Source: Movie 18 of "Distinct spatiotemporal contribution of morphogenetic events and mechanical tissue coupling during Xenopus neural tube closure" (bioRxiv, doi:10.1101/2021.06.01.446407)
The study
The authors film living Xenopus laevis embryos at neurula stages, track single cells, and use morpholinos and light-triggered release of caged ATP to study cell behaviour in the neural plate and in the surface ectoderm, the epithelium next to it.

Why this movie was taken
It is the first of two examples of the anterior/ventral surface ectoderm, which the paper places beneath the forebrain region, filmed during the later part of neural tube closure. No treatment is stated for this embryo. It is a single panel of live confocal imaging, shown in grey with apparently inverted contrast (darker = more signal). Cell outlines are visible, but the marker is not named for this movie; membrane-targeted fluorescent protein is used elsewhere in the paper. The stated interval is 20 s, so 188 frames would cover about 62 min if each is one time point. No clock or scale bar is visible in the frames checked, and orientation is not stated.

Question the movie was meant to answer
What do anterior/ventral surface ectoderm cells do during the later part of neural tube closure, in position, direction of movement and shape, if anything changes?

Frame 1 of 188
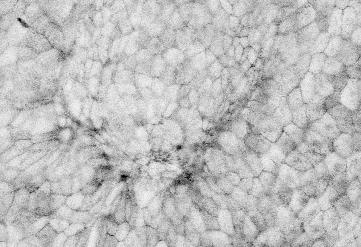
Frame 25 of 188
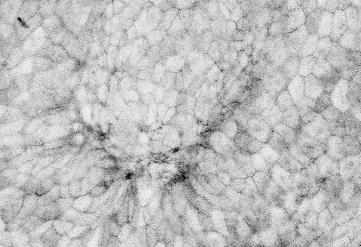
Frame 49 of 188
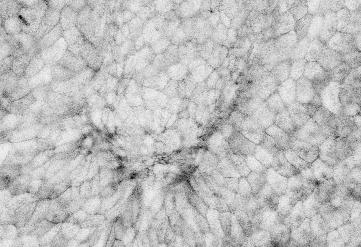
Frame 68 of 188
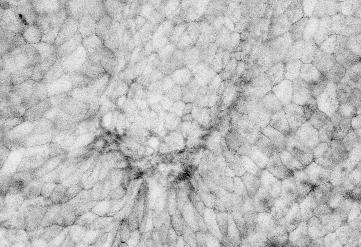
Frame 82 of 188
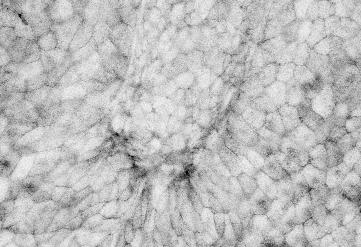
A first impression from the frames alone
Anterior narrowing is concentrated in the central cell while some radial neighbours stay broad. Frames: the central wedge becomes a thin strip, yet late in the movie (about 161-188) opposite-side radial cells are clear, fairly broad leaf shapes. The notes give roughly a fourfold narrowing of the central cell against almost half for the array. Inference: strain is localised at the midline rather than shared evenly by a uniformly stretched sheet. The central cell may be softer, actively constricting, sinking, or about to lose its surface so that the two sides meet. That would help explain how both sides gather without anterior tissue advancing.

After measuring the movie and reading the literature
Skin narrows together first, then at the midline
As the front of the frog neural plate closes, the midline patch of skin and its near neighbours first narrow by similar amounts, and only in the last part of this one movie does the remaining midline strip narrow more than the cells measured beside it.

Beyond the tip of the closing neural plate the surface ectoderm forms a fan of elongated cells. The first reader proposed that its central cell takes the strain while neighbours stay broad, and so may be soft, constricting or sinking.

Cause cannot be tested here: there is one projected plane and no recording of the foci meeting. What can be tested is where the narrowing falls.

The pale central patch narrows about threefold between borders and nearly fivefold at half height from frame 3 to 185, so 'fourfold' is fair. But it looks like two cells at first, which inflates the figure for a single cell.

Until frame 140 narrowing is shared. The centre falls to 0.50 of its width and 4 of 4 columns on its right to 0.37-0.63. Tracked tissue narrows in 11 of 11 bands about the midline (0.27-0.61), with no minimum at the centre, and fades further right (tracking error at most 2 px). One bright right-hand cell, B, narrows less in this phase (0.67-0.72), so sharing is graded. On the left, columns beside the patch shrink from about 15 to 5 px and then cannot be resolved, as a dark scalloped lip appears.

After frame 140 there is a gap, inferred at about 17 frames. From frame 144 to 185 the picture changes. The strip falls to 0.65 between borders and 0.52 at half height, while 2 of 2 right-hand cells measured stay at 0.91-1.00. Tissue tracking agrees: 0.59 at the midline, 0.68-0.80 in adjoining bands. This went against my first reading and supports the reader for the late phase. The immediate right columns could not be outlined this late, so they rest on tracking alone.

The lip touches the strip by then, but the strip narrows equally from both sides (4.5 to 2.2 and 4.5 to 2.5 px), which argues against simple cover from the left. Tilt into a groove, constriction and passive squeezing all remain open.

A second embryo, Movie 19, repeats the early graded band but stops before the late stage, and no lip was seen.

The paper reports that these cells stretch and elongate, with arrows and no widths (Figs 4 and 5). Mouse zippering offers a semi-rosette of about seven wedge-shaped cells. What is left as new is modest: shared narrowing, then a shift to the midline, in one embryo. Z-stacks and a longer recording would decide its cause.

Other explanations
1. The strip is softer, actively constricts or ingresses (about 15%, raised after). For: late narrowing is specific to it among 3 cells measured; area falls about 4x at near-constant length. Against: no radial shrinkage to a point, strip still visible at f188; early neighbours narrow too. No z, myosin or tension data.
2. Left lip hides the strip (about 10% as main late cause, lowered). For: lip abuts it by f143 and left columns vanish. Against: the strip's half-height distances shrink on both sides, left 4.5 to 2.2 and right 4.5 to 2.5 px (f144-185), whereas cover from the left should cut the left only; more than half of the half-height narrowing precedes f141.
3. Tilt into a deepening groove (about 30% as a contributor). For: symmetric narrowing with length kept. Untestable in one projected plane.
4. Two cells read as one (contributor): the early width spans two cells, so part of the overall fold-change may be one dropping out of view. It does not explain f144-185.
5. Drift, splice or display (<3%): phases analysed separately.
Percentages for contributors overlap.

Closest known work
PMC9340557 (opened): nearest; published version of this study, same tissue and elongation claim. Left as new: the width map across the array and its shift to the midline late on, in one embryo.
PMC7008250 (opened): mouse spinal zippering; about seven wedge-shaped surface ectoderm cells in a semi-rosette shorten proximal junctions. Same: several cells narrow towards a closure point. Differs: mouse spine, integrin-dependent, no midline strip or lip described in the passages read.
PMC6069860 (opened): mouse hindbrain neuropore; non-neural cells gather at the closing point then relocate. Differs: species, no width map in the passages read.
PMC10733383 (opened): Xenopus; constricting cells make neighbours elongate or expand. Relevant to unequal strain; a different tissue.
PMC8126771, PMC10618430, PMC5106510: search results only, not opened.

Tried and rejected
My first version held that the central strip was not special; a check contradicts that for f141-188, so it is withdrawn for the late phase. One-sided concealment as the main late cause: lowered by the symmetric half-height change. Long-interval phase correlation failed because tissue deforms. Fixed-row minima could not be matched across f140/141. Focus proxy uninformative. Border-to-border width of D across f111-138 discarded (border switch). Literature search for midline ingression there found nothing specific.

